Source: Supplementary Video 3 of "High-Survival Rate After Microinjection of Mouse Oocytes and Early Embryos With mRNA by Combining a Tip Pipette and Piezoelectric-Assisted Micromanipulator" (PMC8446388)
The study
The authors combine a fine-tipped glass injection pipette with a piezoelectric-assisted micromanipulator, which delivers small mechanical pulses, to inject mRNA into the cytoplasm of mouse oocytes and embryos at several stages. They test how the cells tolerate it.

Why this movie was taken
It shows the procedure on germinal vesicle (GV) stage oocytes from superovulated 8-week-old ICR mice, freed of cumulus cells. These are described as having a fragile membrane and no space between the cell and its surrounding coat, the zona pellucida. The injected material in the study is mRNA encoding GFP, but this is a transmitted-light view on an inverted microscope with no fluorescent marker. Single panel: the thin tapered injection pipette enters from the left, the wide blunt holding pipette from the right; several oocytes lie in the same drop of M2 medium. No clock is printed and the frame interval is not stated. Scale bar 73.5 µm.

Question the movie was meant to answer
How do the zona pellucida, the cell membrane and the oocyte as a whole respond when the pipette is used on a GV oocyte, and what state is each oocyte in afterwards?

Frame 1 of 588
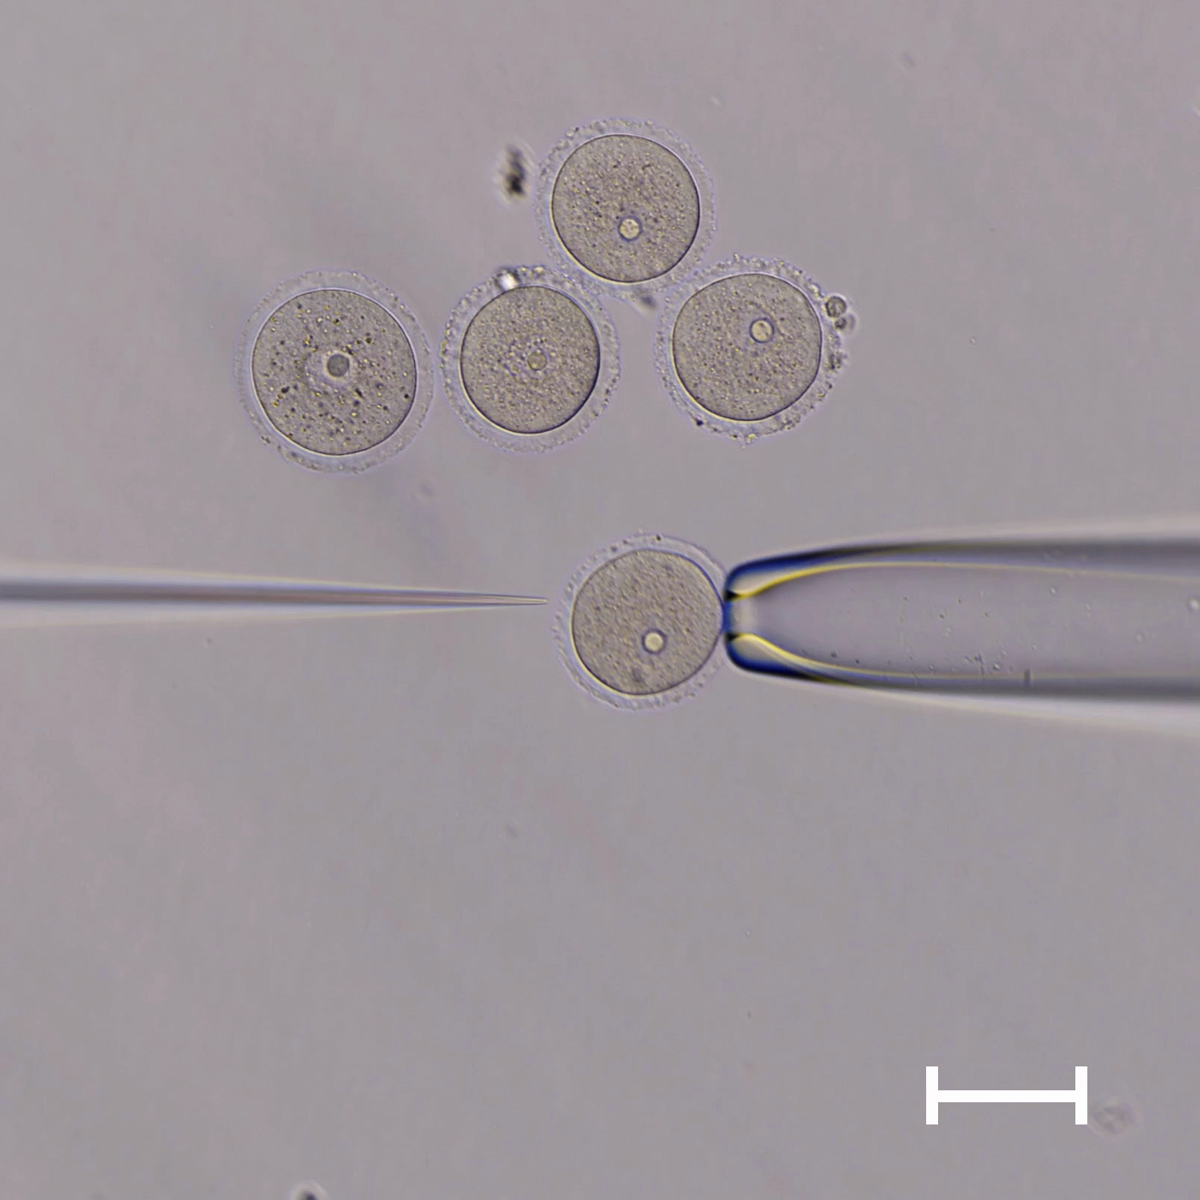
These are fully grown mouse oocytes at the germinal vesicle stage, arrested in prophase of meiosis I. In the ovary, high cAMP sustained by the follicle keeps CDK1 inactive, so the nuclear envelope stays intact while the cytoplasm stores mRNA and protein for maturation. Each cell sits inside a zona pellucida, an elastic shell of crosslinked glycoproteins. Before maturation the plasma membrane lies against it, so there is little slack between shell and cell. The experiment asks whether piezo pulses can drive a fine tip through the zona and a stretchable, easily torn membrane, and whether that membrane reseals before the cell lyses.

The held oocyte is not yet penetrated: suction grips its zona, the injection tip stops just short of the opposite side, and its outline is smooth. It is about 70 µm across, with fine, even cytoplasm and a single round nucleolus marking the germinal vesicle, off-centre. Three free oocytes look similar, each with a nucleolus and no obvious perivitelline gap. The fourth, farthest from the holding pipette, differs: it is larger, near 78 µm, with coarse, scattered granules and a clear nuclear zone around a darker nucleolus. It is probably swollen and damaged, perhaps lysed, although a naturally different oocyte cannot be excluded, and its history is not shown.

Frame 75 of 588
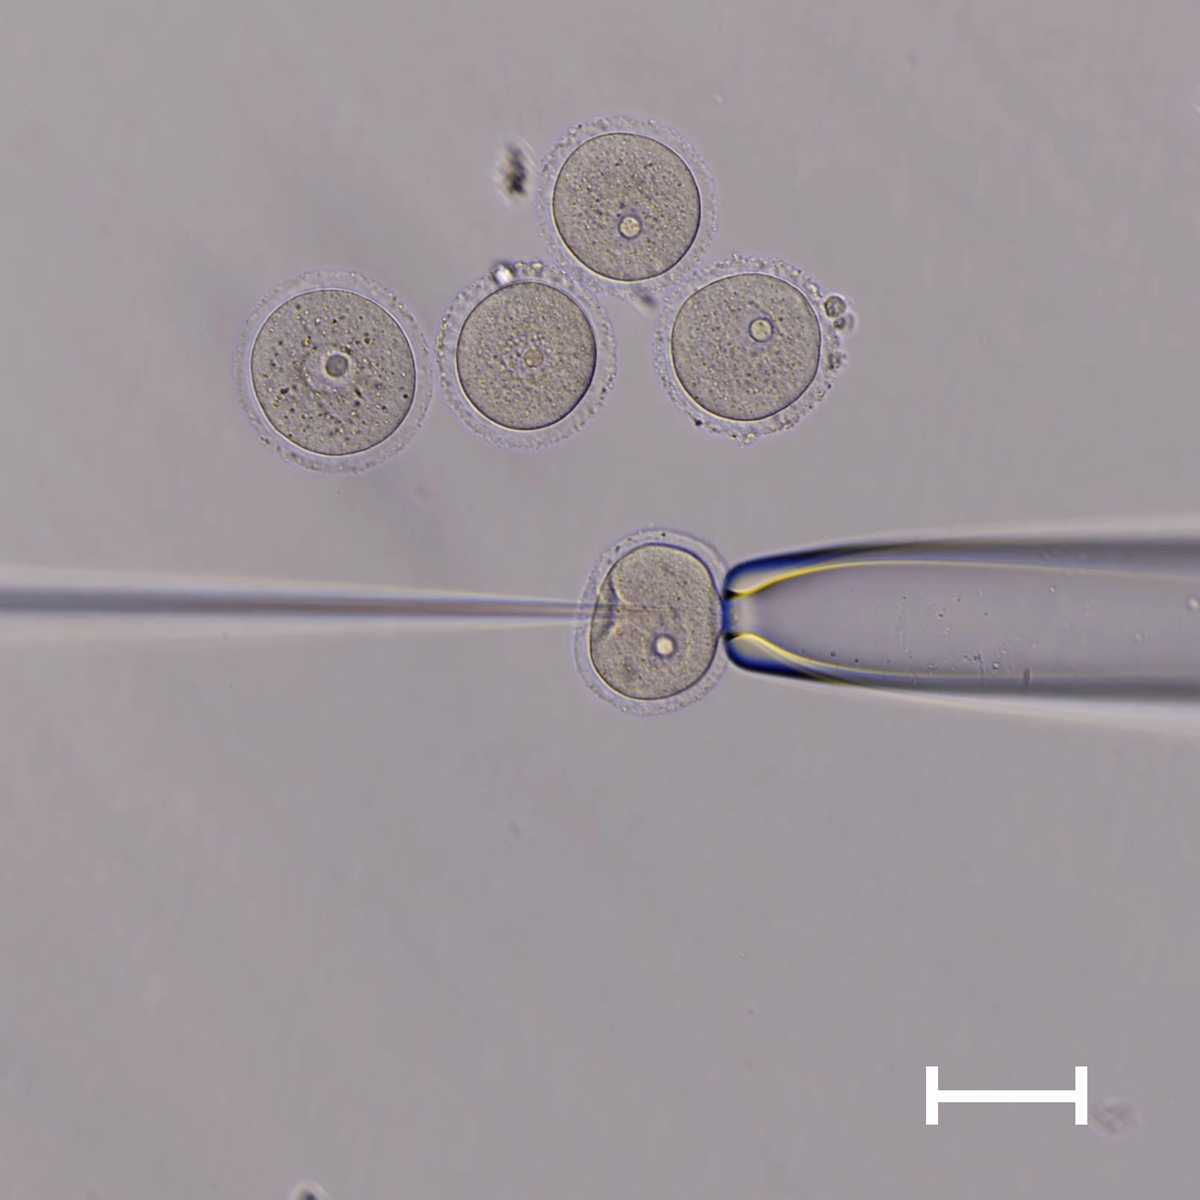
The zona of the held oocyte yields first, and the plasma membrane then takes the load until it too probably breaks. Soon after contact the tip shows inside the zona, so the piezo pulses have probably opened a narrow hole. The membrane and its actin cortex are not yet through: they are pushed in as a funnel with the tip at its apex, while the zona flattens over it and the cell bends into a kidney shape against the holding pipette. This stretched state lasts for most of the interval.

Then, within a few frames, the funnel springs back while the tip moves deeper. The shaft now runs straight on into the cytoplasm, about 15–20 µm beyond the mouth of the shrinking funnel, and the zona regains its convex outline. Before this the membrane always ended at the tip, so it has probably torn there and slid back along the shaft, although a thin unbroken sleeve of membrane could be missed in this view.

The cell remains shortened along the push, about 63 µm against 70 before, and taller across it, as expected for incompressible cytoplasm. Its nucleolus is compact and no cytoplasm escapes, so there is no sign of lysis. The coarse-grained oocyte is unchanged, so its abnormal state predates this injection.

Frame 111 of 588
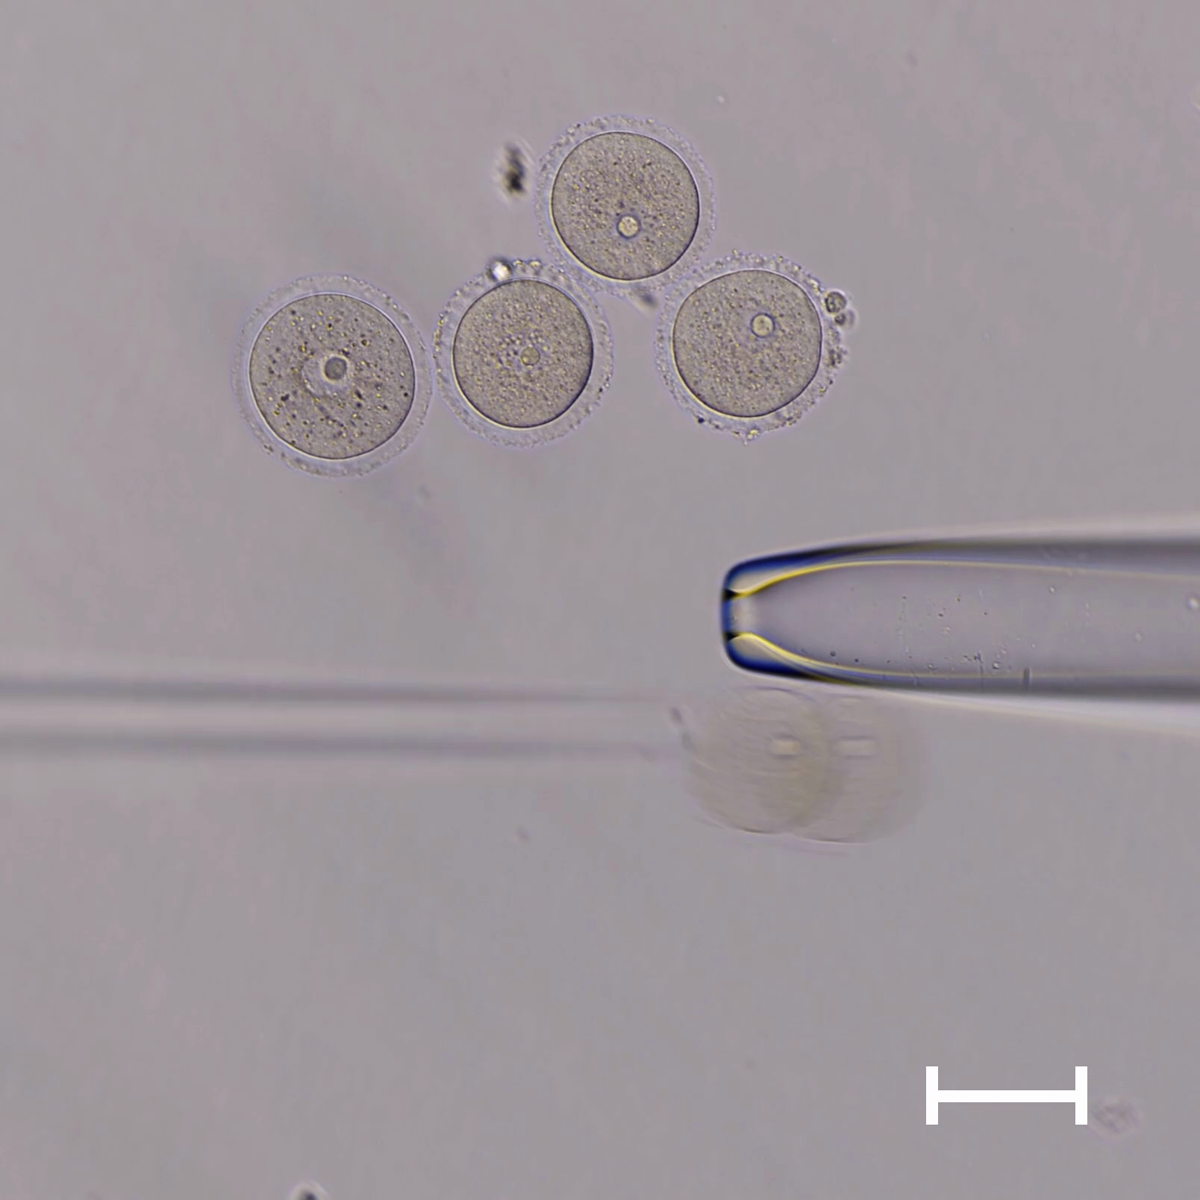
The oocyte recovers its round shape, and much of the recovery comes while the tip is still inside. The funnel grows shallower as the shaft remains visible deep in the cytoplasm, so the membrane is sliding back along the pipette rather than following a retreating tip, which strengthens the case that it was pierced. The last of the dent vanishes as the pipette withdraws, and the cell regains a width close to its starting 70 µm. Cortical actomyosin tension and cytoplasmic pressure probably drive this recoil.

The even cytoplasm, compact nucleolus and absence of a leak after withdrawal argue against immediate lysis, so the hole has probably resealed. In other cells resealing depends on entering calcium and on vesicles fusing with the membrane (PMC4814109). The mRNA is invisible here, so delivery itself is not shown.

The injection shaft then sweeps the oocyte sideways off the holding pipette; its doubled outline is motion blending, not division or fragmentation, and hides its finer condition. The free oocytes show no change in state.

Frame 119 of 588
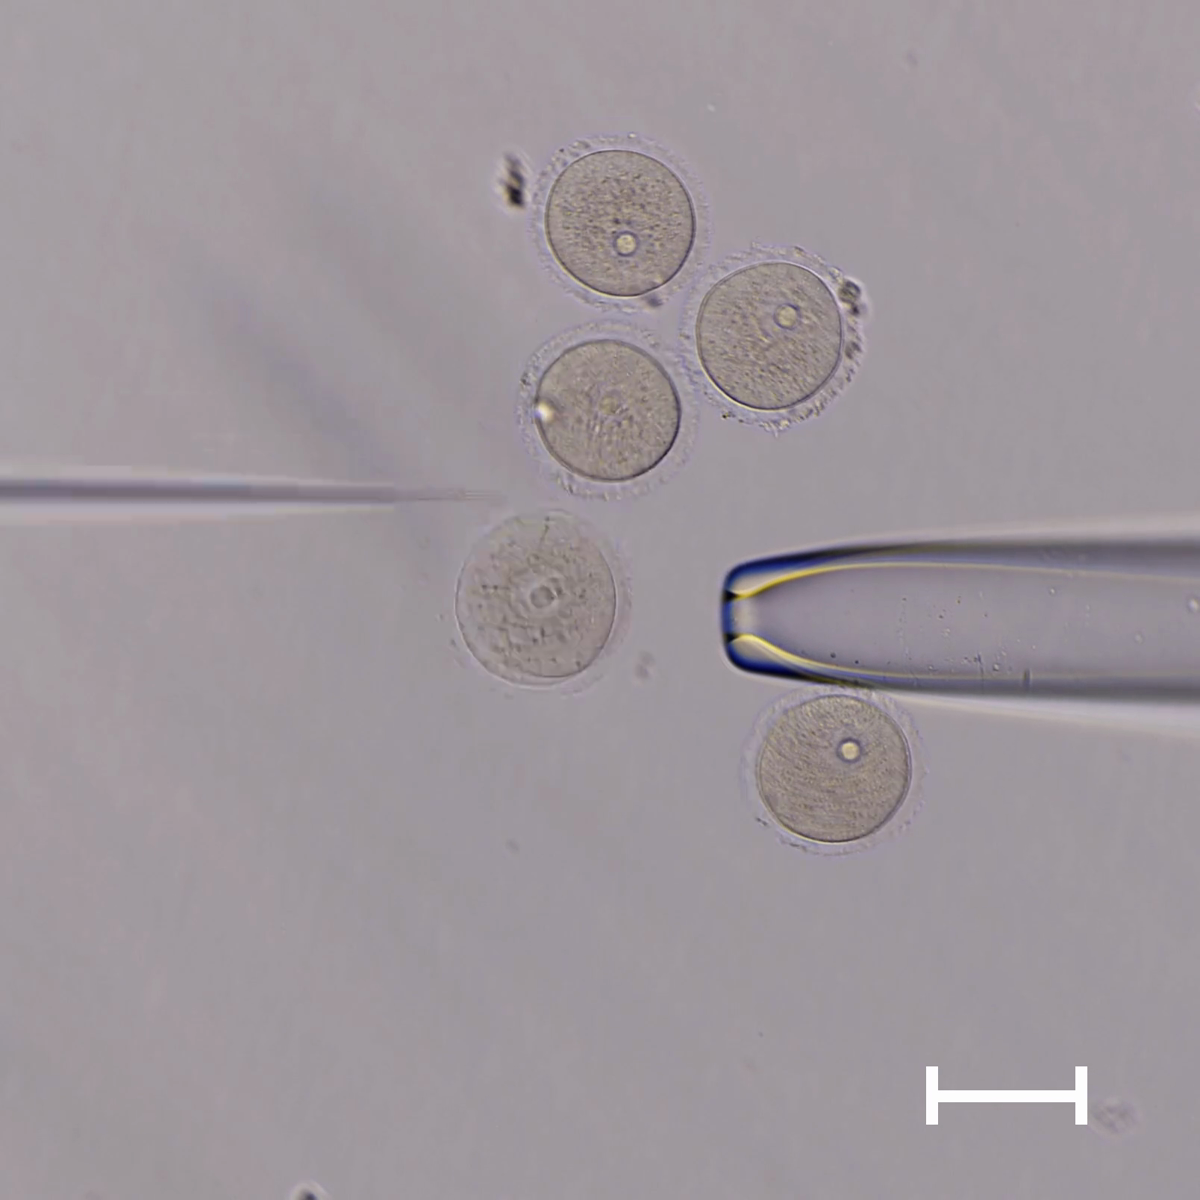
The injected oocyte now rests beside the holding pipette, and with its outline sharp again the earlier reading of no immediate lysis is stronger. It is round, a little over 70 µm across, with a compact off-centre nucleolus, fine cytoplasm and no leak. It looks like its uninjected neighbours, as expected if any membrane hole closed promptly and the cortex kept its tension. Slower damage and mRNA translation cannot be judged on this timescale.

The pipette then sweeps the coarse-grained oocyte and its neighbour toward the holding pipette, and both move as intact bodies inside their zonae. The neighbour rolls: a bright particle on its zona turns through roughly a quarter turn and is not a polar body. The coarse oocyte keeps its scattered granules and paler nuclear region without spilling material. That cohesion does not show it is alive, since the zona could contain a dead cell too. Its doubled nucleolus is motion blending.

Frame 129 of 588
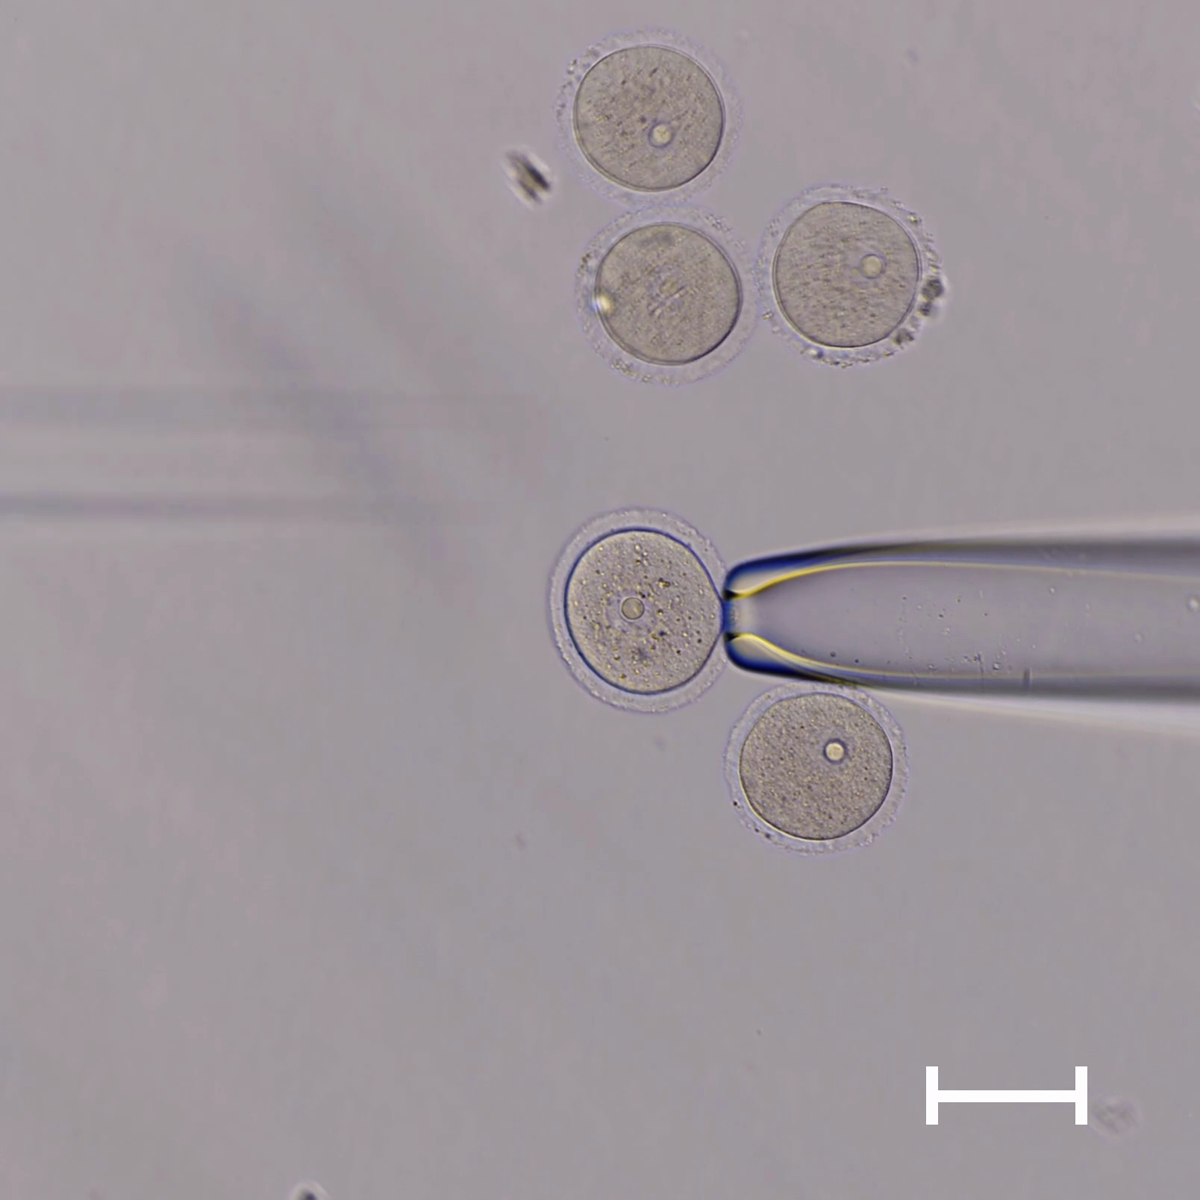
The coarse-grained oocyte is now the held cell, and its structure argues against the earlier suggestion that it might have lysed. Now sharply focused, it has a continuous membrane following the zona almost all round, and its doubled nucleolus resolves into one compact body inside a clear nuclear zone, so the germinal vesicle is probably intact. A lysed oocyte would be expected to lose that crisp boundary. It is still large, about 76 by 79 µm, with coarse granules, possibly clustered organelles or lipid inclusions, so it may be a stressed or simply different cell. Viability cannot be read from this view.

Suction draws its zona and cortex slightly toward the holding pipette, the only deformation so far, because the injection tip has not touched it.

The injected oocyte stays about 72 µm across, with fine cytoplasm and a compact nucleolus, which extends the evidence against early lysis. Its three uninjected neighbours are displaced together, probably pushed clear by the injection pipette, and stay round.

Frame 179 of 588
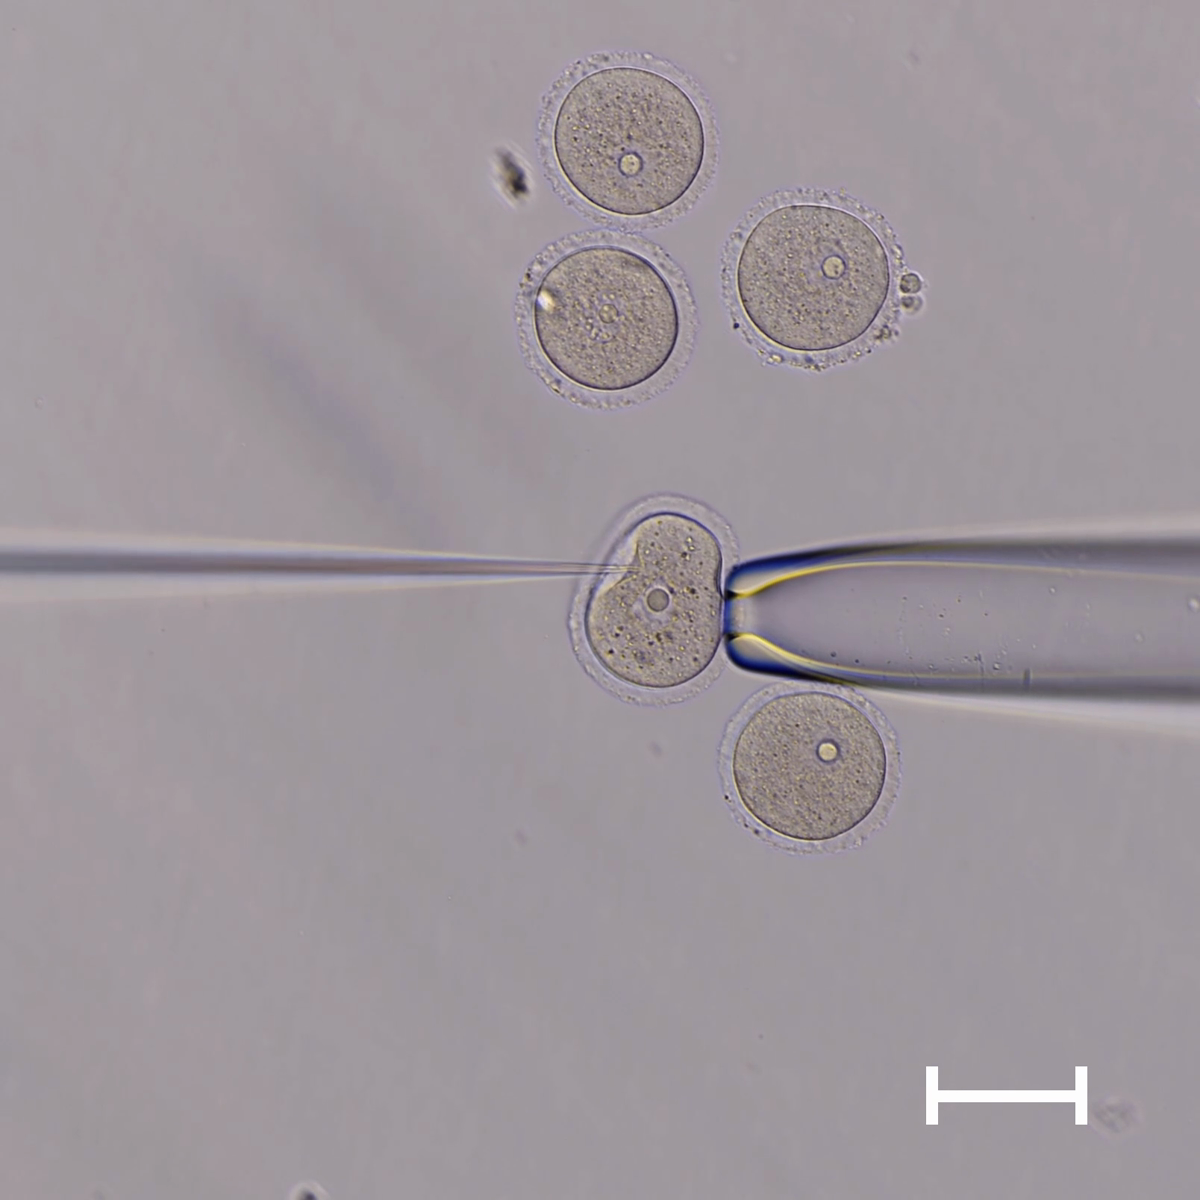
The coarse-grained oocyte's zona has probably been perforated, and its plasma membrane and cortex now take the load. The zona flattens slightly at first contact, then the cell surface caves in abruptly. The tip lies inside the zona, whose outline still bridges the shaft, while the membrane recedes beneath it and opens a clear gap. Membrane and coat therefore fit closely without being firmly attached here.

The smooth hollow is much broader than the tip, probably because cortical tension spreads the force, though fluid expelled into the gap could widen it too. The cell shortens to about 63 µm along the push and lengthens to about 82 µm across it. Its compact nucleolus shifts toward the holding pipette, carried with the cytoplasm. No granules escape, so the membrane is probably stretched rather than torn, which further weakens the lysis idea. Delivery into the cytoplasm is not shown.

The first injected oocyte stays round, about 71 µm across, with no delayed collapse so far.

